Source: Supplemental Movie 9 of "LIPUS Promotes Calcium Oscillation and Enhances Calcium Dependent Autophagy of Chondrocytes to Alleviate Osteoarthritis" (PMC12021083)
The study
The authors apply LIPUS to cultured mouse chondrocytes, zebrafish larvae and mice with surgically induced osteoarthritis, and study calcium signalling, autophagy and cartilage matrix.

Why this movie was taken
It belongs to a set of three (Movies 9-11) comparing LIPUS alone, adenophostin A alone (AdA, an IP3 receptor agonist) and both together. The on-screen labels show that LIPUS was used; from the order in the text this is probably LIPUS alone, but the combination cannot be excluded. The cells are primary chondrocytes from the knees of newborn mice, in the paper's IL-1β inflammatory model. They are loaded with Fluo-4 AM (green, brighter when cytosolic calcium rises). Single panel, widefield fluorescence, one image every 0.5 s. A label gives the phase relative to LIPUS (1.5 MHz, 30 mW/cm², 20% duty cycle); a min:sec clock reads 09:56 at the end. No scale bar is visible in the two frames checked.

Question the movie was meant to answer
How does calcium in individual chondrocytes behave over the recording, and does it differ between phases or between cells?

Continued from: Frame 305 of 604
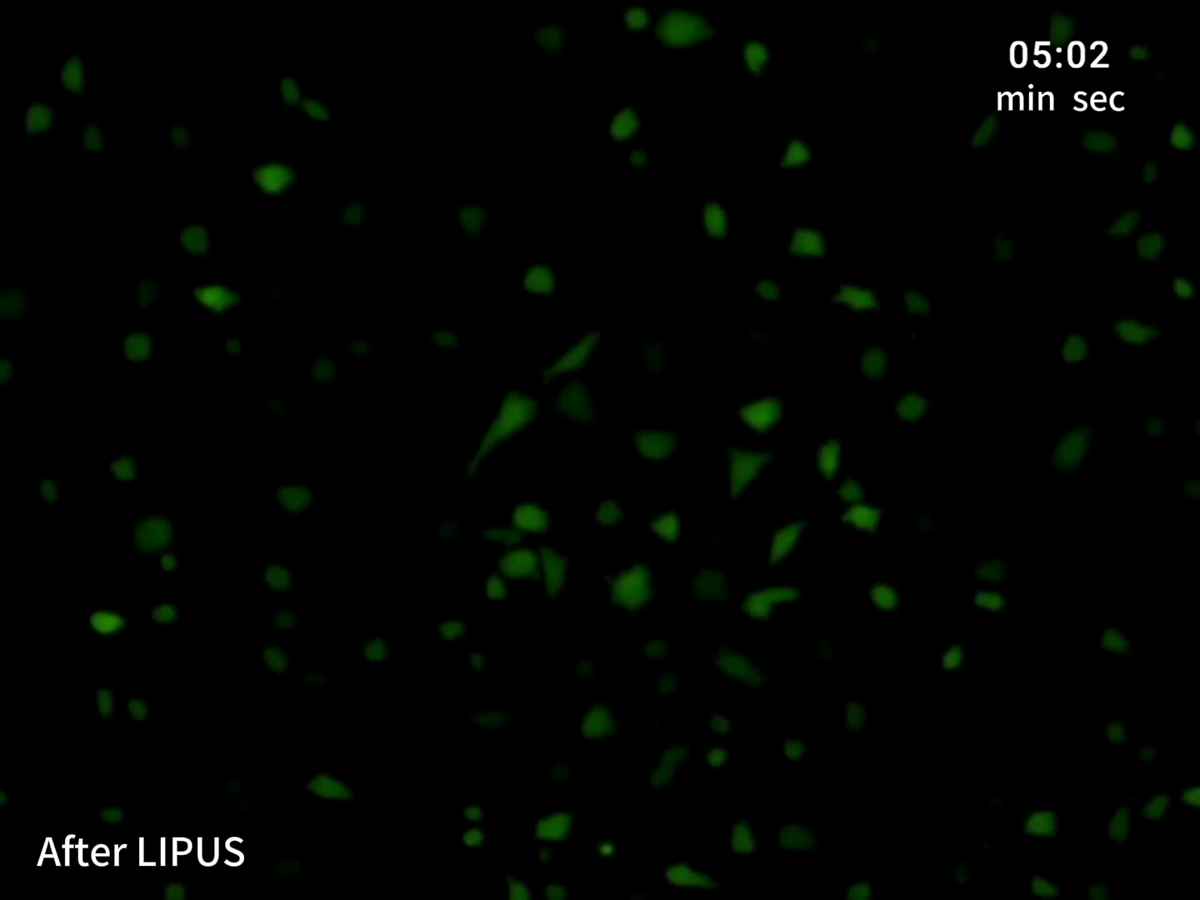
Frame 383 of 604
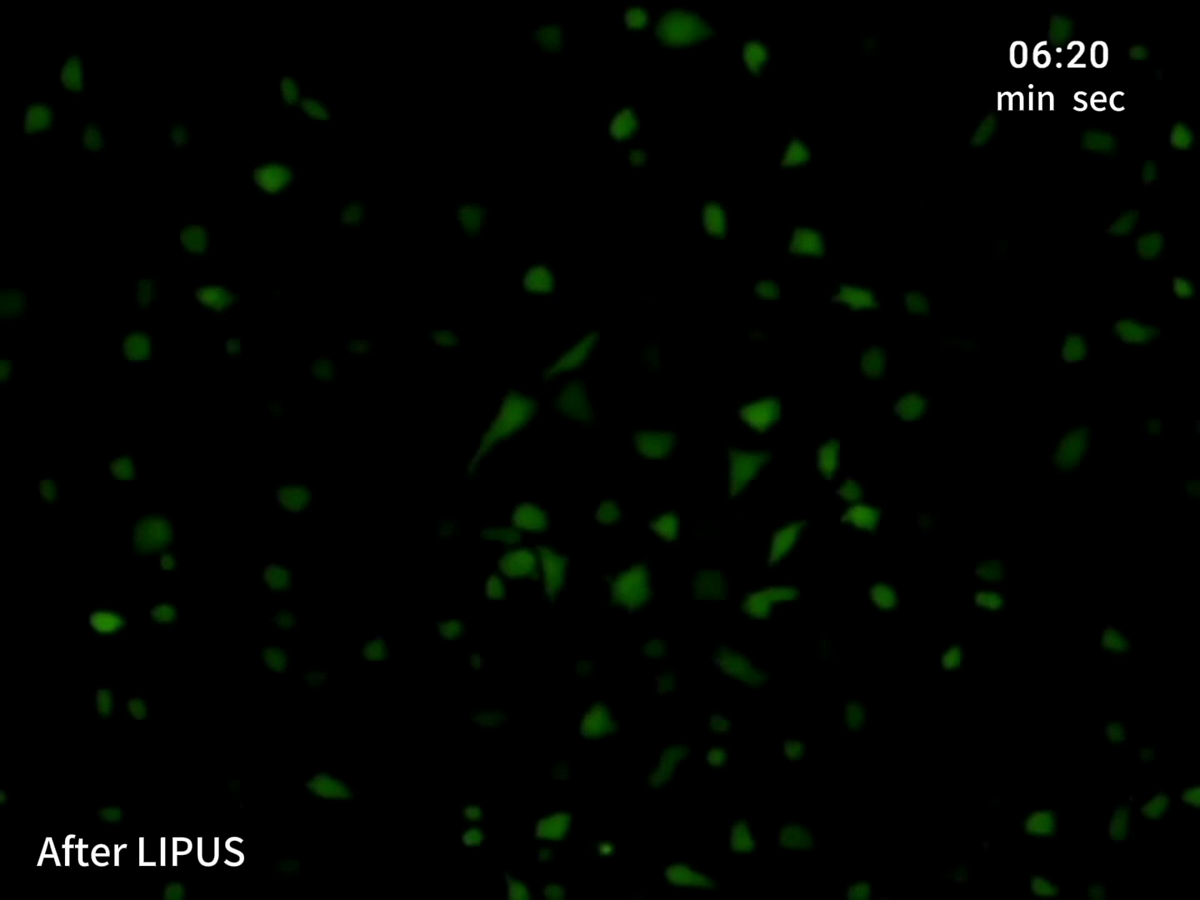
A few chondrocytes show different calcium dynamics while most of the population stays at rest, two to three minutes after LIPUS. The rounded cell up and to the right of the tapered cell, which appeared bright at 05:02, declines to baseline by about 05:40 and fires again from 06:12, reaching a second peak by 06:20. Pulses about 80 s apart would fit cycles of IP3-driven ER release and SERCA refilling, although intermittent entry is possible and two peaks do not establish a regular rhythm, especially as the first rise fell in the probable recording pause.

The tapered cell loses Fluo-4 signal steadily from 05:02 until it is nearly back to its earlier level by 06:20, so its pumps are now outpacing a waning supply. A faint cell in the upper right fades almost to background within about 10 s. A dim cell above the central rounded cell flashes to several times its brightness at about 05:45 and is back down within half a minute. With no wave or shared timing, this remains cell-autonomous activity; delayed LIPUS priming is neither shown nor excluded.

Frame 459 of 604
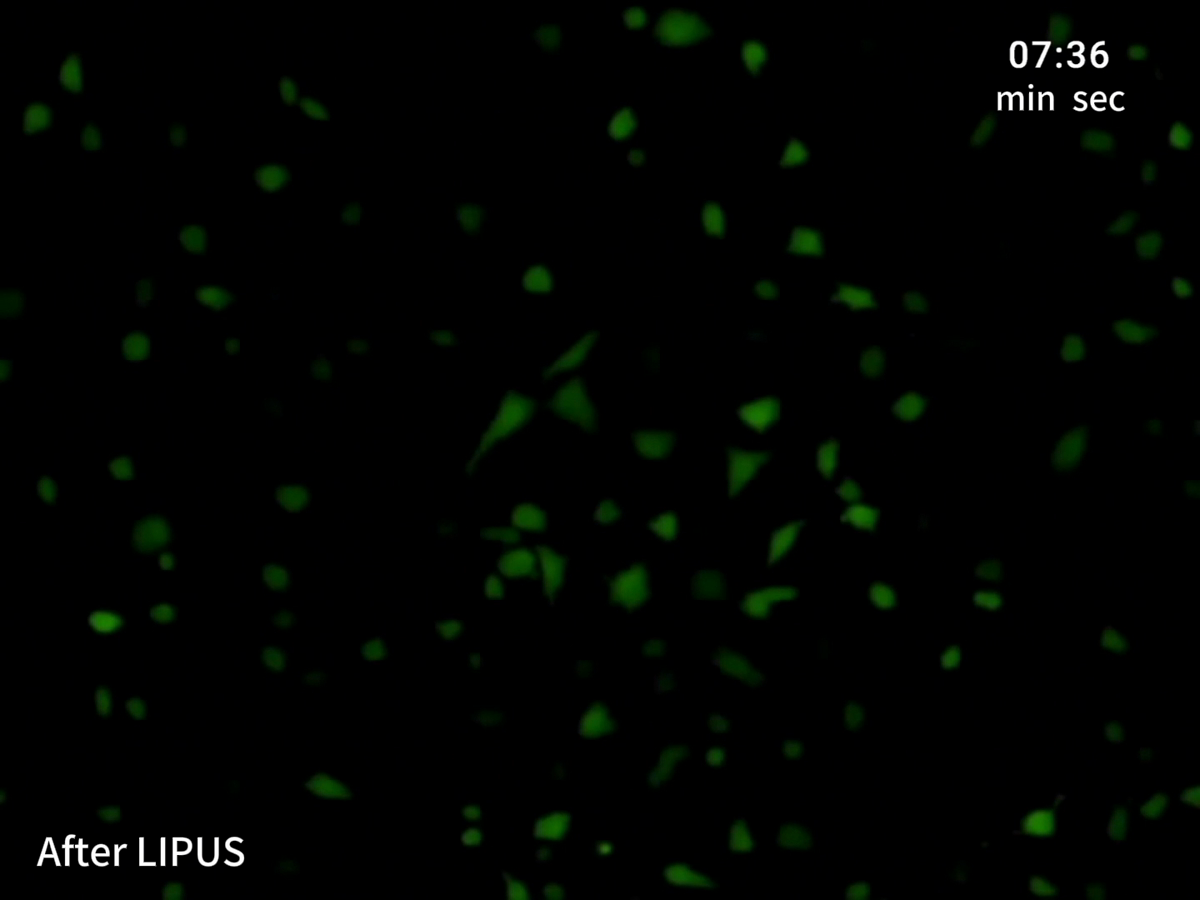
Individual chondrocytes keep cycling calcium on their own schedules between about three and a half and four and a half minutes after LIPUS, while most of the population stays at rest. The dim triangular cell beside the elongated cells, which first rose around LIPUS onset, more than doubles its Fluo-4 signal again between 07:30 and 07:36. Because it can fire long after the ultrasound stopped, its earlier rise is weaker evidence for a LIPUS response, although lasting sensitisation is possible.

The lower-right cell doubles by 06:38, sags to about half of that rise near 07:10, recovers partly by 07:20 and is still raised at 07:36. A two-humped elevation suggests renewed release or entry before the first was cleared, rather than a flat balance with its pumps. Thin processes at its edge become visible at the same time, most simply because calcium lit dye in existing extensions, not because they grew.

The rounded upper-left cell loses its second pulse, supporting repeated release and refilling. The small far-left cell that fired before LIPUS nearly triples near 07:20 and is falling again by 07:36. These onsets are scattered, with no wave between the cells, consistent with cell-autonomous triggering.

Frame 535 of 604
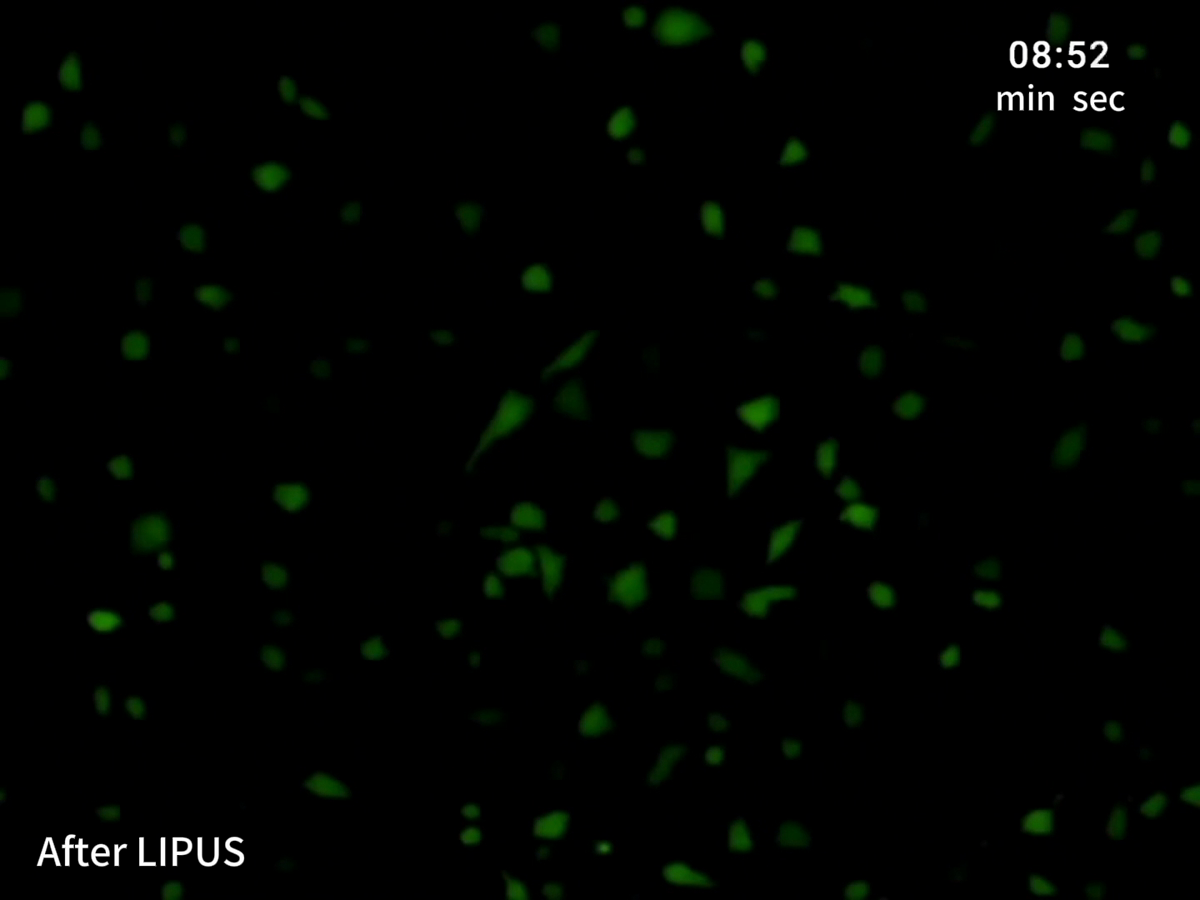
Most chondrocytes remain at rest between four and a half and six minutes after LIPUS, while a few end one calcium transient or begin another. The triangular cell beside the elongated cells loses Fluo-4 signal between about 07:50 and 08:14 and then stays low, so its second transient lasts under a minute. Its neighbours hold steady, which points to SERCA and plasma-membrane pumps outpacing a waning supply rather than to bleaching.

The lower-right cell also clears its long elevation, from about 07:50 to a minimum near 08:30, and its thin processes disappear with it, supporting the earlier reading that calcium had lit existing extensions. By 08:52 it is already turning up again.

Two cells on the left brighten toward the end. The lower one climbs gradually from about 08:05 and is highest at 08:50. The upper one, the cell that pulsed twice before, rises within about 10 s near 08:45. This third rise is smaller and follows a longer gap than the one between the first two, suggesting irregular, threshold-triggered ER release or intermittent entry rather than a fixed oscillator. No wave links the two, and delayed LIPUS sensitisation still cannot be separated from spontaneous activity.

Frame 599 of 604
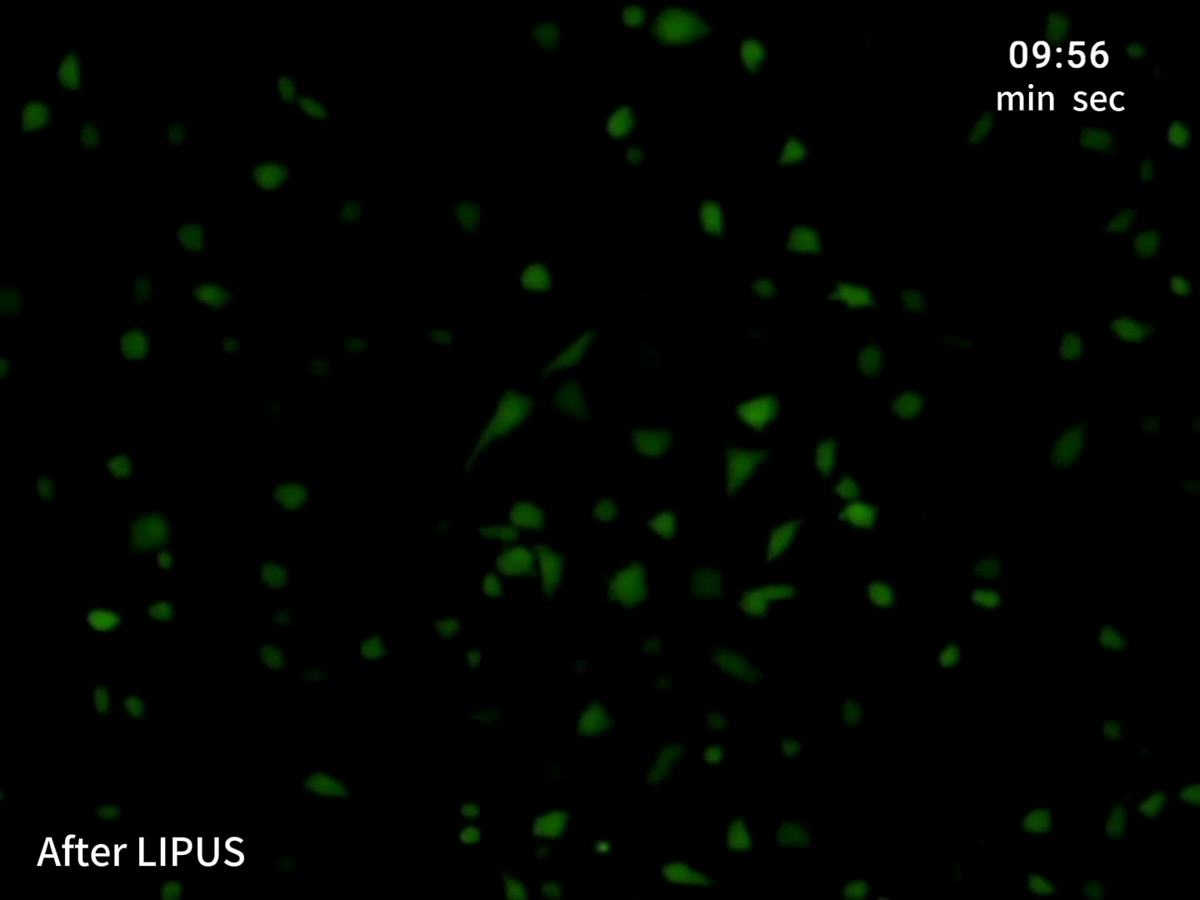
The chondrocytes end the recording mostly at rest, with a few still cycling calcium on their own. The lower-right cell, already turning up at 08:52, is high by about 09:05, stays near its peak until about 09:20, and is back at baseline by 09:50. Its thin processes reappear and fade with the cell body, which supports lasting extensions lit by calcium. This shorter pulse soon after a longer elevation fits partial ER refilling and renewed release, or intermittent entry. Nearby cells stay level, so neither focus nor bleaching explains it. Both recent risers on the left decline by about 09:25, the lower one settling slightly above its earlier level, while a faint cell below the central cluster nearly doubles in the last 20 s.

Across nearly ten minutes of clock time, the clearest difference is between cells: a minority, about one in six, makes clear transients, irregularly before, during and after LIPUS. Such transients are not more frequent during LIPUS than in the minute before it, and become rarer later. No synchronous response appears, but the brief baseline and lack of an unstimulated control leave subtle changes in firing frequency possible.

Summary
Chondrocytes keep cytosolic calcium low by pumping it into the ER and out of the cell. IP3-driven ER release or channel entry can raise it briefly, and Fluo-4 reports the balance, although not the source. Most cells here hold nearly steady Fluo-4 levels, while about one in six rises and falls independently.

Before LIPUS, a rounded cell near the centre clears calcium and a small far-left cell doubles its signal. Around LIPUS onset (00:59) a loose group of cells rises at staggered times, several of them before the switch, and some fall while ultrasound continues. Neither onset nor offset (02:59) brings a shared change.

Afterward, a tapered upper-left cell rises from about 03:50 and is nearly back down by 06:20, its rounded neighbour pulses three times, and the triangular cell fires again near 07:30. The lower-right cell is raised from 06:30 to about 08:00 in two humps and peaks again near 09:15. No calcium wave crosses between cells. Recording was probably paused for roughly half a minute at 05:00, so the abrupt changes there are not true speeds.

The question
The movie answers this partly. Cells clearly differ: most stay near their own level, while a few make irregular, unsynchronised transients (frames 37, 85, 137, 213, 289, 383, 459 and 535). LIPUS brings no visible gain: the typical cell changes by 1% or less across onset and offset. Clear transients start at about 10 per minute across the field before LIPUS, 3 to 7 during it, 3 to 4 in the next two minutes and 1 to 2 later, depending on the criterion. The decline may be cells settling after handling, and the counts are small.

Sparse firing does not need ultrasound: in the companion movie without a LIPUS label, presumably AdA alone, a similar minority fires. Spontaneous transients are also known in human chondrocytes within cartilage, where they can spread between neighbours (PMC5719003); no spread is seen here. A modest effect cannot be excluded, because the baseline is one minute and no untreated control is shown. The companion without ultrasound labels makes this movie LIPUS alone or LIPUS with AdA, still not settled which. Replicate recordings with sham stimulation and several minutes of baseline are needed.

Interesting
First, a few cells fire repeatedly while neighbours stay quiet. The far-left cell fires before, during and after LIPUS, and the triangular and right-edge cells fire around onset and again minutes later. This could reflect more IP3 receptors, greater P2Y input or a distinct IL-1β response. Recurrence is certain, the cause is not. Longer control recordings, apyrase and post-imaging IP3R staining would test it.

Second, several rises near LIPUS onset begin up to about 20 s before the label changes. Either they are spontaneous, which I think likelier, or the label lags the transducer. A recorded trigger signal and repeated on-off cycles would decide.

Third, the lower-right cell's thin processes appear and vanish with its calcium, during LIPUS and in both later elevations, so they are probably lasting extensions. A bright bead beside the cell, perhaps the end of one process, peaks before the body in the first rise but after it later. A membrane dye would show whether the bead belongs to the cell, and fast line scans where calcium starts.

